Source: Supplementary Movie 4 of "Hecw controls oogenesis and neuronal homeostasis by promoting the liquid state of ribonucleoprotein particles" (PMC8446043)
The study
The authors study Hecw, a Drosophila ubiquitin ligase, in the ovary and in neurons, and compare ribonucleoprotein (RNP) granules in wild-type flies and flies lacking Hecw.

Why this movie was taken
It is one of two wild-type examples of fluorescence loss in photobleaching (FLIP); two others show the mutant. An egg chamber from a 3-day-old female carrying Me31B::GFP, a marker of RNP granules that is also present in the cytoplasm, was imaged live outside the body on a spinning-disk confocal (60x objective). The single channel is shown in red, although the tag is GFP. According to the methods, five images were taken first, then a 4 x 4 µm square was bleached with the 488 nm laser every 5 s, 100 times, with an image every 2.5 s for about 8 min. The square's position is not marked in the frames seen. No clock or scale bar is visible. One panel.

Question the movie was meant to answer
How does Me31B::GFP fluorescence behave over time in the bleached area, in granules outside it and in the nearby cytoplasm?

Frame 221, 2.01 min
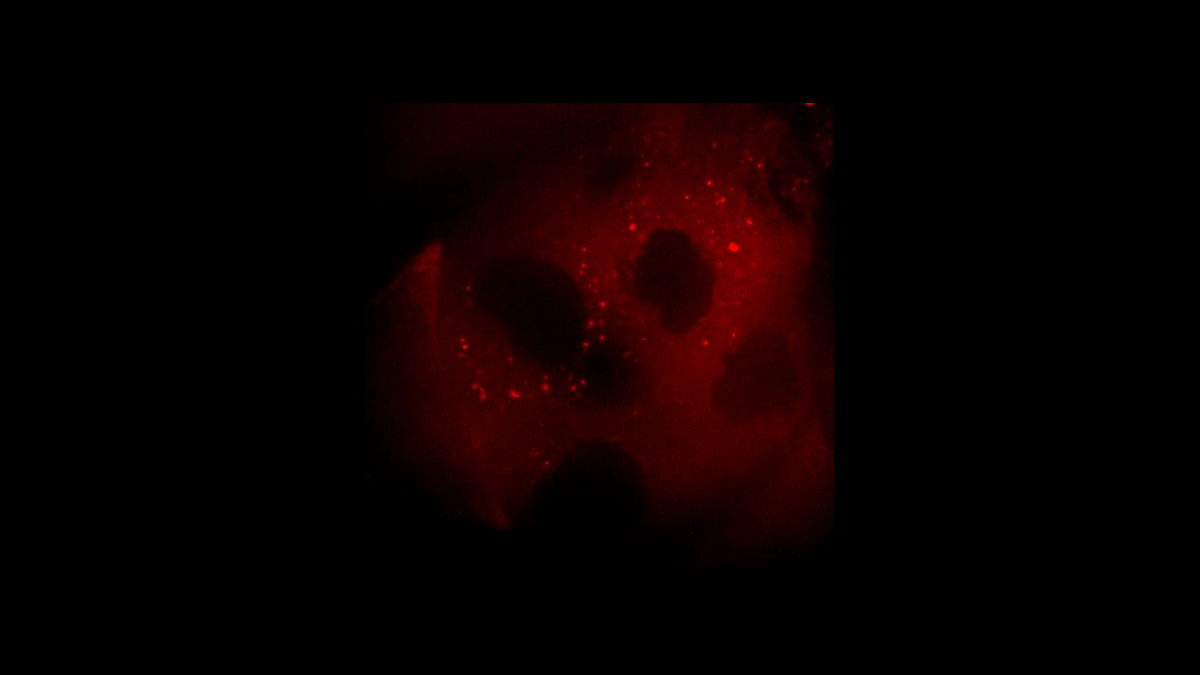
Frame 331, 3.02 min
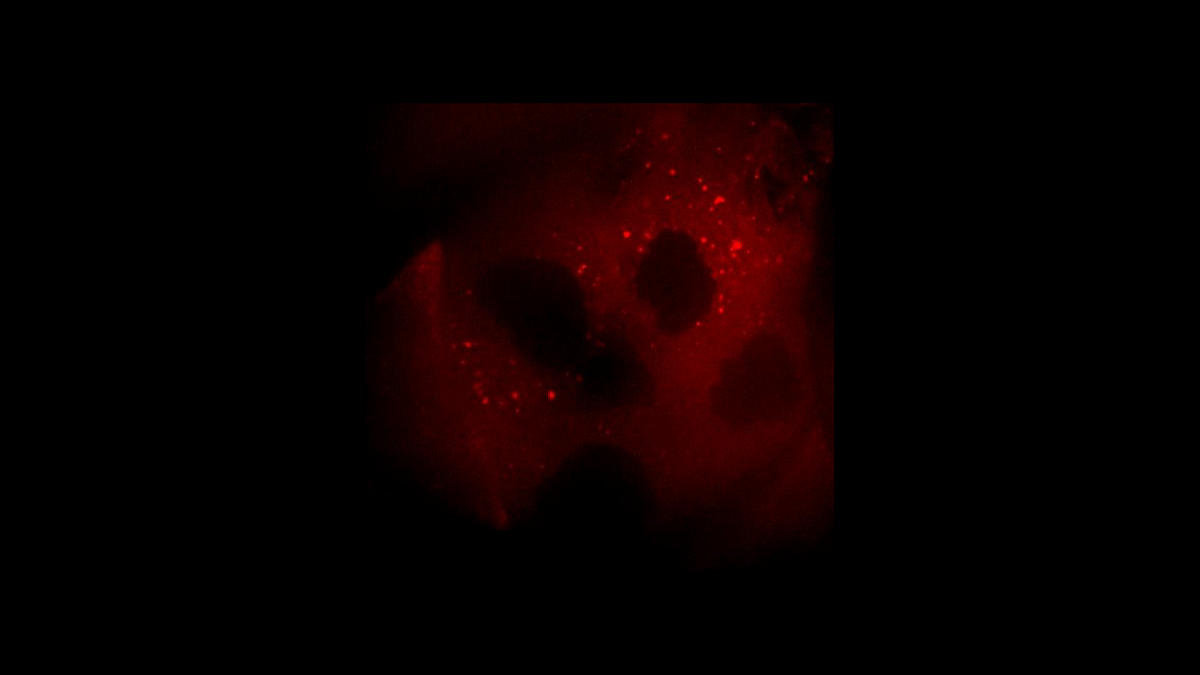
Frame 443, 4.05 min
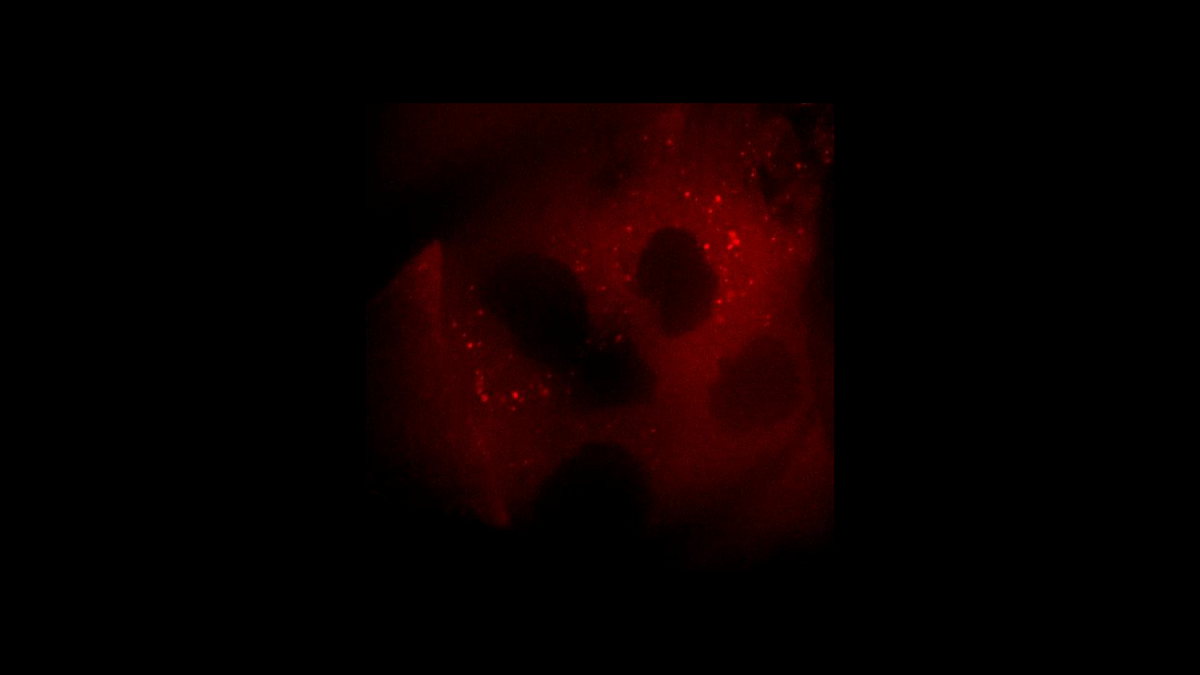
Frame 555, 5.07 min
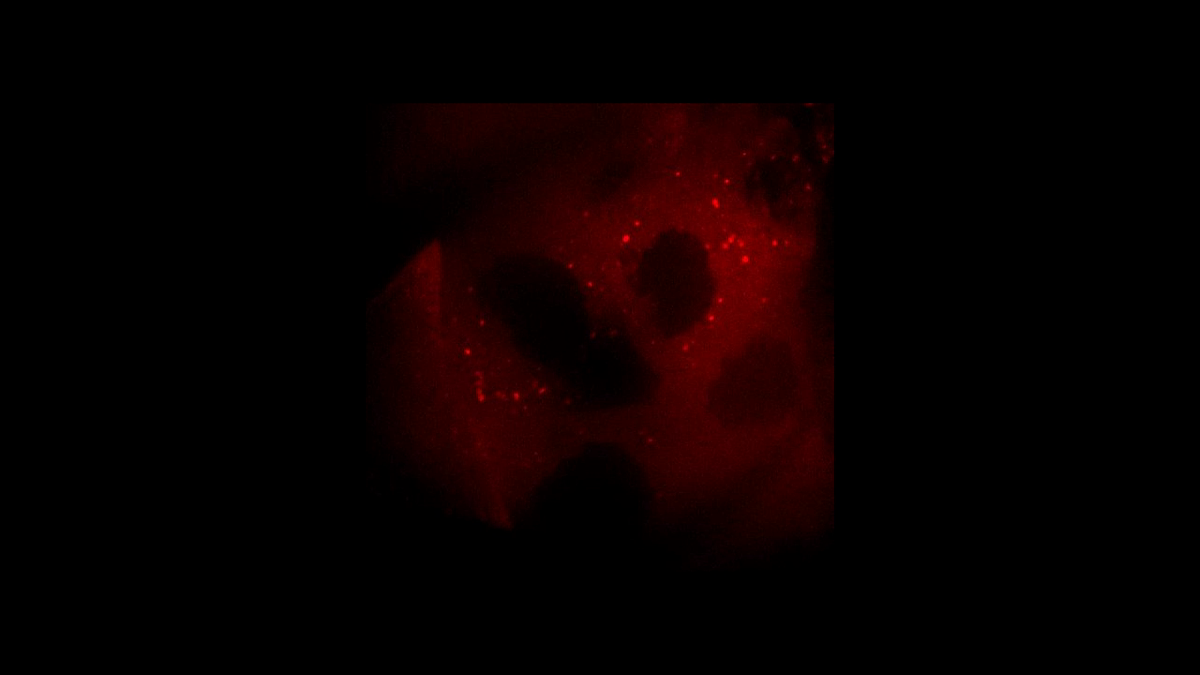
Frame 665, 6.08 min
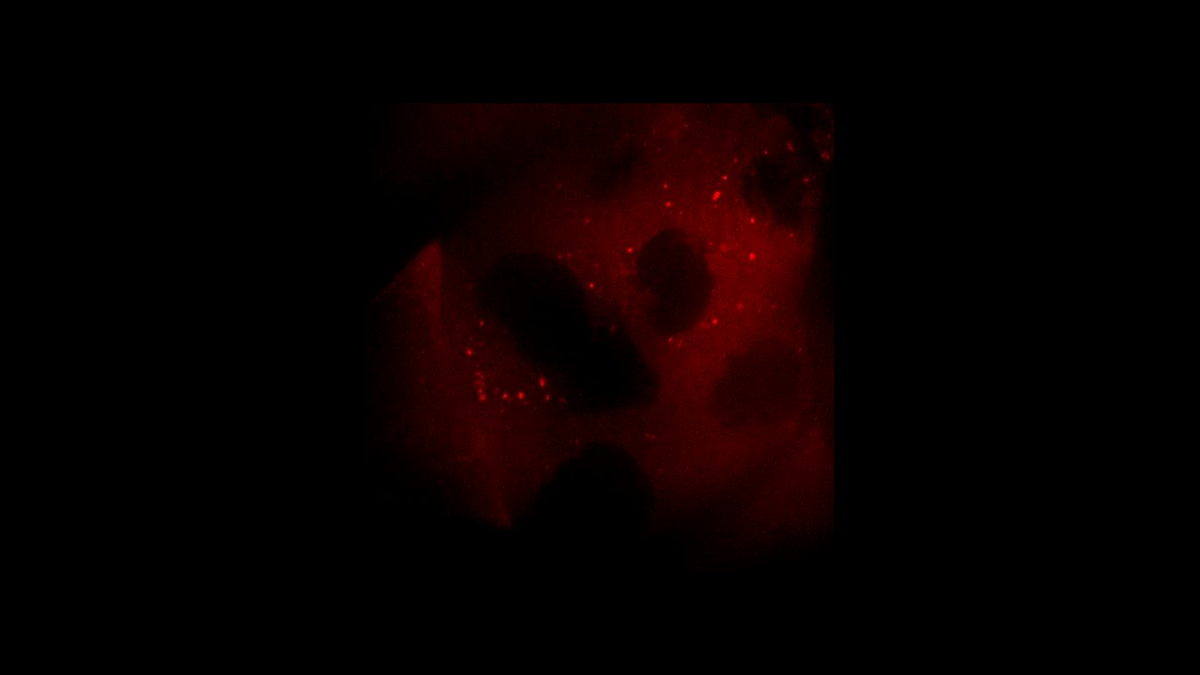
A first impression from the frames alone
The drained Me31B zone ends at fixed, steepening, nearly straight edges instead of a spreading gradient. Seen: from about 2 min the dark zone stops advancing. By 5 to 8 min it is a wedge with a straight lower margin and a sharp outer corner, next to cytoplasm that stays bright. Inference: free diffusion would give a smooth, widening gradient, so a barrier to Me31B exchange probably lies here, most simply a nurse-cell membrane. Ring canals are known to connect these cells, so leakage across the edge could reveal how slowly diffuse Me31B passes between sister cells. A denser cytoplasmic or ER domain within one cell would be the less expected alternative.

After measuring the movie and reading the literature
Bleaching darkens one nurse cell, up to its border
Repeatedly bleaching one small spot in a fly egg chamber darkens a patch that fills out to fixed, sharp edges, most likely the membrane of a single nurse cell, while the cells next to it lose far less light.

Nurse cells in a fly egg chamber are large sister cells enclosed by membranes and joined by ring canals. If one spot in a nurse cell is bleached again and again, mobile protein throughout that cell should drain away and the loss should halt at its membrane. The movie fits this, but the membrane itself could not be tested: nothing marks it, and no step is visible at the border before bleaching.

The observation holds with one correction. The lower margin moves from 33 to 48 px along the measured line between 1 and 6 min, then stays; its width falls from 29 to 18-20 px. The front slows from 2-3 min and is pinned only by about 5-6 min; the dark area more than doubles after 2 min. At the end, light remaining is about 0.1 of the start inside the lower margin and 0.4 outside, and the gradient is about eight times steeper at the edge than nearer the spot. Touching cytoplasm on the right keeps 0.65; distant cytoplasm and a separate egg chamber about 0.8.

Steep edges that stay in place appear in 10 of 18 directions from the bleach spot; none of 25 points elsewhere in the movie scores as high, and simulated free diffusion gives 0 of 18. A poorly permeable wall reproduces the steep edge. Of three other movies, two pass the same control: wild-type Movie 5 (7 of 18) and mutant Movie 6 (8 of 18). Mutant Movie 7 (5 of 18) does not, as 4 of 25 control points do as well. Movie 5 shows the angular outline best.

A membrane is the best reading, at about 90%. Against a simple picture, cytoplasm left of the first nucleus keeps 0.69-0.80 while the nucleus's near end darkens to 0.02. That cytoplasm may belong to another cell, or light over the nucleus may be haze; this is unsettled. Cytoplasm just below the edge loses more than distant regions, which could be leak, a tilted membrane or out-of-focus bleaching.

The paper does not plot the edge, but its Methods use 'a different nurse cell' as a steady reference, and its figures draw a dashed outline that is dark inside at 471 s. Supplementary Fig. 5 covers FRAP only within granule-free cytoplasm. Ring-canal transport to the oocyte and FLIP as a barrier test are known. The finding is real and ordinary; its use is a reminder to keep measurement regions inside the bleached cell.

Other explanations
1. Free diffusion with a spreading gradient: against it, the measured profile and 0 of 18 simulated directions. Under 2%.
2. Dense cytoplasmic, ER or actin domain inside one cell, wholly or for part of the border: not excluded without a membrane marker; the undrained cytoplasm beside nucleus 1 is the only hint. Against: angular, cell-sized outline in Movie 5. About 6%.
3. A nucleus or other dark structure entering focus: late changes exist at upper right, but the wedge grows outward from the bleach spot from the first bleach and drift is small. Under 2%.
4. Display scaling: black clipping exaggerates the dark inside, but cannot make a fixed edge that narrows over time. Under 1%.
5. Bleaching-cone geometry: expected to give a smooth halo, not straight corners (inference); may explain part of the loss outside.

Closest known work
Nearest opened: PMC8446043 (source): same movies; uses a different nurse cell as steady reference. Left as new: only the measured edge profile.
PMC8896832 (opened in passages): cytoplasm and photoconverted microtubules move from nurse cell to oocyte through ring canals. Differs: directed flow to the oocyte, not diffuse exchange between sister nurse cells by FLIP.
PMC5780497 (opened in passages): FLIP in cultured cells; delayed loss outside the spot marks hindrance such as the nuclear membrane. Same logic, different system.
PMC11385318 and PMC8106954 (not opened, search openings only): ring-canal size and structure.
The searches (titles and abstracts only) gave no paper plotting this edge in nurse cells.

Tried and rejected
Pre-bleach dark line at the lower edge: none, only a weak bump of about 1 grey level. Automatic mask of nucleus 1 failed in a check (whole frame) and was redone in a check. A one-sided-wall simulation matched poorly and its bleach accounting changed with D; replaced in a check. Single-time edge search was noisy; replaced by the 4-8 min stability test and its off-centre control. That control removed Movie 7 from the repeats: 5 of 18 directions is no better than 4 of 25 off-centre points. Counting only edges with inside F/F0 below 0.5, Movie 7 has 1 of 18. Ring-canal leak was not estimated: imaging loss, bleaching cone and focus are not separable.

